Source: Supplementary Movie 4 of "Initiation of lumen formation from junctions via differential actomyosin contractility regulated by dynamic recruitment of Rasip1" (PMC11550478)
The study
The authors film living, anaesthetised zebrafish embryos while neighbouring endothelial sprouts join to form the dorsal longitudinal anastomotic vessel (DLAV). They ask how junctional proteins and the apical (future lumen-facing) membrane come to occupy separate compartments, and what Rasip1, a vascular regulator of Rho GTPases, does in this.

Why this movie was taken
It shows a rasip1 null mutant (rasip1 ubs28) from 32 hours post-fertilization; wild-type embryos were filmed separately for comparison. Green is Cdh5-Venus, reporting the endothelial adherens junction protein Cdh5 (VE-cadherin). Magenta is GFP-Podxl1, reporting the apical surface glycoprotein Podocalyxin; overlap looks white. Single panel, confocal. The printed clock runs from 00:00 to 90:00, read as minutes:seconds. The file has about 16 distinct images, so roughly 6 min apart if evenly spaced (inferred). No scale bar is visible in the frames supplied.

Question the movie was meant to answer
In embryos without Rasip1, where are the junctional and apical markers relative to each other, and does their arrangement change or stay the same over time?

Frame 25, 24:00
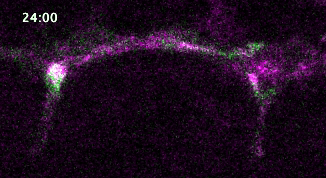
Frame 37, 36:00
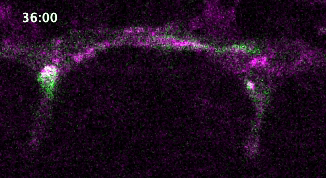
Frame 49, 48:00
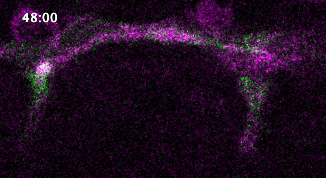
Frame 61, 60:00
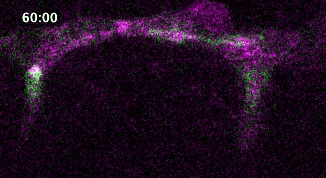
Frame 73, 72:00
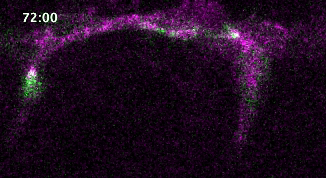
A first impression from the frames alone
The two stalks may run the same sequence at different times, so the left-hand collapse may not be an endpoint. Frames: in the right-hand stalk a compact mixed Podxl1/Cdh5 patch shrinks to a dot (36:00), loses Podxl1, leaves a ragged Cdh5 remnant (42:00-48:00) and is separated from the apical signal of the branch by a gap. By 60:00 the stalk has broadened and rejoined the branch, and a Podxl1 strand fills it by 90:00. The left-hand contact shows the early half of this order, more slowly: shrinking mixed cap, Podxl1 loss, Cdh5 remnant, then a thinning bridge to the arch. Inference: the remnant may be a stage that the mutant passes through before a second, stalk-wide reconnection. The notes treat the left-hand event as a failure, and the movie ends too early to tell.

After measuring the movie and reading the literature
A fading vessel contact may be replaced later
In one zebrafish embryo lacking Rasip1, one of two vessel contacts lost its lumen-surface marker and then most of its junction marker, after which its stalk looked wider and carried lumen-surface marker continuous with the vessel above; the other contact showed only a partial version of the loss, so whether both follow one sequence cannot be told.

What cannot be tested comes first. The movie is flattened, carries no lumen tracer, shows one embryo with two contacts, and ends before the left contact's fate is known. It cannot show that the two contacts share a sequence.

Without Rasip1, the boundary between junction and apical protein is poorly kept. On the right, the first reader's order is largely there. The Podxl1 patch shrinks to a dot at 36 min and no bright patch remains at 54 min, while Cdh5 lasts longer: the Podxl1/Cdh5 ratio at the Cdh5 peak falls from 1.76 to about 0.4 between 24 and 48 min. Cdh5 then dims and spreads along the stalk. From about 54 min the stalk looks about twice as wide as at its thinnest, and from 72 min strong Podxl1 is continuous from the branch into its upper half. This is 1 of 2 contacts.

Several measurements go against a strong reading. The stalk was never cut off; dim marker bridges the gap. It does not fill; the foot stays dim. Mid-stalk summed Podxl1 is flat while width rises, and no band measured ends above its starting value, so a flat stalk turning into view is possible. The Podxl1 front moves in one step, and the stalk had its own Podxl1 maximum at 60 min, so growth from the branch is not shown.

The left contact shares one feature, Podxl1 falling more than Cdh5 (2 of 2). But its Cdh5 peak only falls from 242 to 185, its ratio partly rebounds at 90 min, its stalk does not widen, and its bridge to the arch is no weaker late than early. Recovery on the left: 0 of 1.

Other movies help little: 0 of 5 show the sequence. A wild-type stalk-tip ring persists for 140 min; the four mutant movies are short and lack Podxl1.

The paper enlarges only the left contact and reports Podxl1 dispersal, transient rings and collapse. The nearest paper, on the same allele, reports collapsed rings, delayed discontinuous lumens and transient pockets that later merge, but also that initially unlumenised ISVs remained so to 96 hpf. Wild-type rings can collapse before stable ones form. What remains new is one right-hand contact whose loss was followed by apical continuity. Its mechanism is untested. Volumes over several hours with a lumen tracer, each contact aligned to its Podxl1 loss, would decide.

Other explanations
1. Stalk turning in depth, thin side to flat side. For: width rises with flat mid-stalk signal; Methods flatten stacks by projection. Against: a Cdh5-flanked Podxl1 core appears, which turning alone need not give. Untested. About 28%.
2. The reader's shared, delayed sequence. For: Podxl1 falls more than Cdh5 at 2 of 2 contacts. Against: 0 of 1 left recovery; left Cdh5 peak still 185 of 242; the right never disconnected; left width does not rise; the ratio partly rebounds at 90 min. About 15%.
3. Blood-pressure inflation (type I anastomosis). Against: the stalk foot stays dim. But the Podxl1 step at 66-72 min is abrupt, so inflow through the DLAV is not excluded. About 10%.
4. Crosstalk, bleaching or drift. Crosstalk was tested for Myl9a-GFP and Venus (Fig. S11 legend), not seen for Podxl1; it could add white overlap but not make the channels diverge. Bleaching cannot give a late rise. About 2% as the whole explanation.

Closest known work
Nearest: PMC8380458 (opened; Development 2021). Same allele: about 34% collapsed anastomotic rings, delayed and discontinuous lumens, transient luminal pockets that later merge into the anastomotic compartment, some lumenised ISVs collapsing later, mean diameter normal by 5 dpf. Against routine recovery: initially unlumenised ISVs remained so to at least 96 hpf. It does not, in the passages read, follow one contact through Podxl1 loss, Cdh5 loss and later apical continuity; that single right-hand case is all that is left as new.
PMC11564304 (opened): wild-type immature rings collapse before stable pockets form; heg1/krit1 contacts collapse; same two markers used for type I and II lumen joining; transient lumenisation in 2/33 krit1 mutants. Different genotype and stage.
PMC11550478 (source, opened): collapse and Podxl1 dispersal; no later recovery in the passages read.

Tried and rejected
Whole-crop threshold width was rejected because it included the branch; replaced by centreline profiles and contiguous widths. A physical break at the gap was rejected: both markers stay above background. A clear gain of marker as the cause of widening was not supported in the mid-stalk. Steady downward growth of Podxl1, claimed in my first draft, was dropped: the front is a step and the stalk already held a local maximum. Front values at 18-30 min include the old patch and were not used. A monotonic thinning of the left bridge was dropped. A bright mixed spot on the arch peaks at 66-72 min and fades by 84 min, so mixed bright patches can also come and go elsewhere.

